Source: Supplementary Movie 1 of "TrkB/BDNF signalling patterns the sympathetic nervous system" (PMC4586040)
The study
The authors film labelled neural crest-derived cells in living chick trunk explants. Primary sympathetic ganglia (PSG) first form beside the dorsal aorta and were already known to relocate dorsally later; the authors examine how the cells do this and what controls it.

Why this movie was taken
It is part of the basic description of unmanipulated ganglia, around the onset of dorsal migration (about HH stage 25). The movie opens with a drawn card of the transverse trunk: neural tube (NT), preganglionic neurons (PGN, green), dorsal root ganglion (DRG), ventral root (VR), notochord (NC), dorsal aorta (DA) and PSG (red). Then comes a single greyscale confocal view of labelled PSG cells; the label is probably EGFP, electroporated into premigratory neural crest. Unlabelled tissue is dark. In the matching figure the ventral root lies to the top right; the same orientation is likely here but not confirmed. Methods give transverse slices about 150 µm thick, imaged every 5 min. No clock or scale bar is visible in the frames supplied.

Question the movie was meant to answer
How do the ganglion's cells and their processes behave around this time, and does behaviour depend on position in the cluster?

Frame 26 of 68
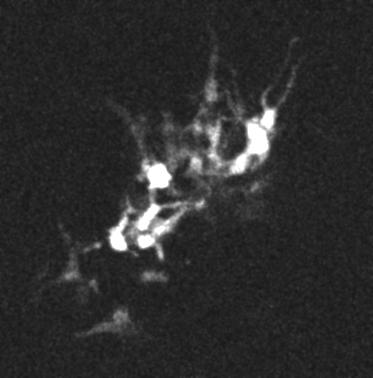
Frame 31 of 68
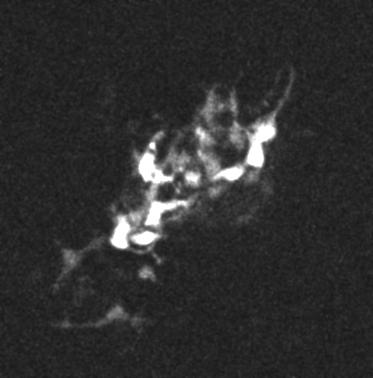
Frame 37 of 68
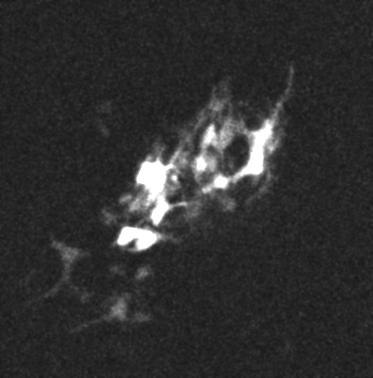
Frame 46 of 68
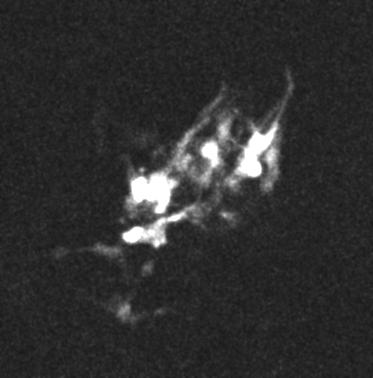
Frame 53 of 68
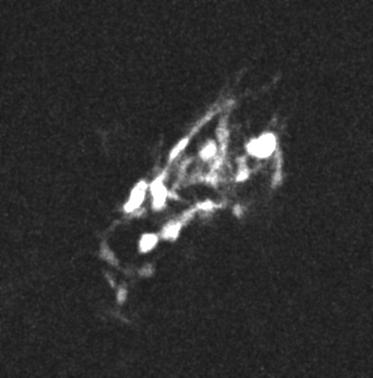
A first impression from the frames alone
The leading process keeps its tip at nearly one spot while its cell repeatedly reshapes. Seen: after its early shortening, the tip ends at almost the same place from about frame 31 to 48 (roughly 85 min at 5 min per frame). Meanwhile the cell body pinches, links and unlinks with the cell behind, and rounds at its rear. Other processes here come and go within a few time points. Inference: the tip is probably anchored, to matrix, an unlabelled axon or an unlabelled cell, and acts as a tension-bearing hold rather than a probe. A stop boundary would look similar. The notes say its reach persists but do not treat the fixed endpoint as a feature.

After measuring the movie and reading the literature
Ganglion cell's front process pauses at one spot
One thin process (1 of 1 followed, in one movie) at the front of a migrating chick sympathetic ganglion ended at nearly the same place for about 85 minutes while its cell changed shape, then was lost within about 15 minutes; its tip was no steadier than the base of the same process, and whether it gripped or pulled on anything was not tested.

First, what is missing. Deciding whether this process is anchored needs z-stacks of this field, a label for axons, matrix or adhesions, a cut to look for recoil, and a static landmark. None was available, so the cause is untested. The count is one process in one movie.

What is seen: a front process of the chick primary sympathetic ganglion ended at about (290, 66) px in 18 of 18 frames from 31 to 48, about 85 min, with SD 2.1 by 3.5 px, roughly 1-2 um. Its cell changed shape meanwhile. The reader was right about that. But the tip is not specially fixed. The base of the same process stayed in an equally small zone, and up to a lag of 35 min it moved less than the tip; only at the two longest lags did it move more. Tip x also crept by about 4 px, opposite to the base. No static landmark could be tracked, so drift is unlikely rather than excluded.

Evidence on tension is mixed. Against it, the shaft was bent, clearly more so in 3 of 7 late frames, its distal part swung, and the base did not approach the tip during the window. For it, as the process shortened at frames 48-50, the front of the cell moved about 6 um towards the old endpoint before falling back. This could be a pull, or only a thickening process base. By frame 51 the process could not be traced.

Another process then extended from the medial part of the cluster. Its mean tip over frames 59-68 lies about 6 px from the old one, but in single frames it is 5-18 px away: 7 of 10 within 10 px, none within 5. That is the same general area, not a demonstrated shared site. Fig 1b and 1c appear to mark these two processes, without comment.

None of the 5 other movies opened gives a measured parked tip. Long-lived processes appear by eye in Movies 6 and 8, both manipulated, but they also shift. Tips advance in Movie 4 and a trailing process retracts in Movie 2.

The source already reports protrusions that persist towards the nerve and form stable contacts; loaded leading processes are measured in other migrating neurons. What is left as new is a tip trace of one process. The plainest account is a persistent probe that stalled and withdrew; weak anchoring remains possible.

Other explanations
1. Weak anchoring to an unlabelled axon, cell or matrix (about 0.2). For: confined tip; Movie 8's caption says root and ganglion extensions meet and are maintained. Against: the tip is no steadier than the base; no label to test it.
2. Tension-bearing hold, the reader's reading (about 0.08). For: steady endpoint; the brief 6 um surge at 48-50. Against: a bent shaft, clearly more bent in 3 of 7 late frames; no approach of the base during 31-48; the surge is lost by 52-53. A bent shaft does not exclude tension if the shaft is laterally held. Force and recoil untested.
3. Optical end: process leaves the imaged volume or fades below detection (about 0.12). For: volume and projection of this display are not stated; a second process ends in the same general area. Against: in the 5 frames profiled the signal falls from about 9-13 SD to 2.5 or less within about 8 to 12 px. Not excluded.
4. Stop boundary (about 0.05). Against: in 3 of 10 frames the second tip lies some 15 px further out, and the first process began near (297,63).
5. Drift: not formally excluded, since no static landmark could be tracked. Two other cells shift in x by about +15 and +14 px net over frames 31-47 (the second first moves back 9 px) while the tip shifts about -4; this shows no shared shift, but they are moving cells, so it is weak evidence.

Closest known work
Nearest: PMC4586040 (source, opened): same movie; reports that front protrusions point to and persist towards the nerve. Left as new: only the tip position over 85 min in one process. 
PMC11790904 (opened, passages): olfactory interneurons; the leading-process growth cone makes traction and extension raises membrane tension, which triggers soma movement; measured with probes, unlike here. 
PMC4245908 (opened, passages): microtubule tension in the leading process of GnRH neurons; no parked-tip measurement in the passages read. 
PMC4301650 (opened, passages): zebrafish cranial neural crest filopodia and directional migration; no fixed-tip result in the passages read. 
PMC6689027 (not opened, abstract only): filopodia adhere to matrix and lifetime goes with myosin IIA at the base. 
PMC3367809 (not opened, abstract only): neural crest chains use short-lived filopodial contacts.

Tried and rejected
Landmark: the faint object near (103,140) jumps in y between 121 and 150; background fixed pattern is weak (r=0.11). Saturated body centroid merges with neighbours, so the process base was used. Strictest tip threshold failed. Automated medial and second tips are noisy. Shared endpoint for two processes: weakened by the 5-18 px single-frame distances and by occupancy maps in which the two shafts approach only near their tips. Rounding at 52-53 as mitosis: no nuclear label. Movie 6 time-space plot too cluttered for a tip trace; Movie 8 held frames 93-101 and 151-159 not counted as stability.

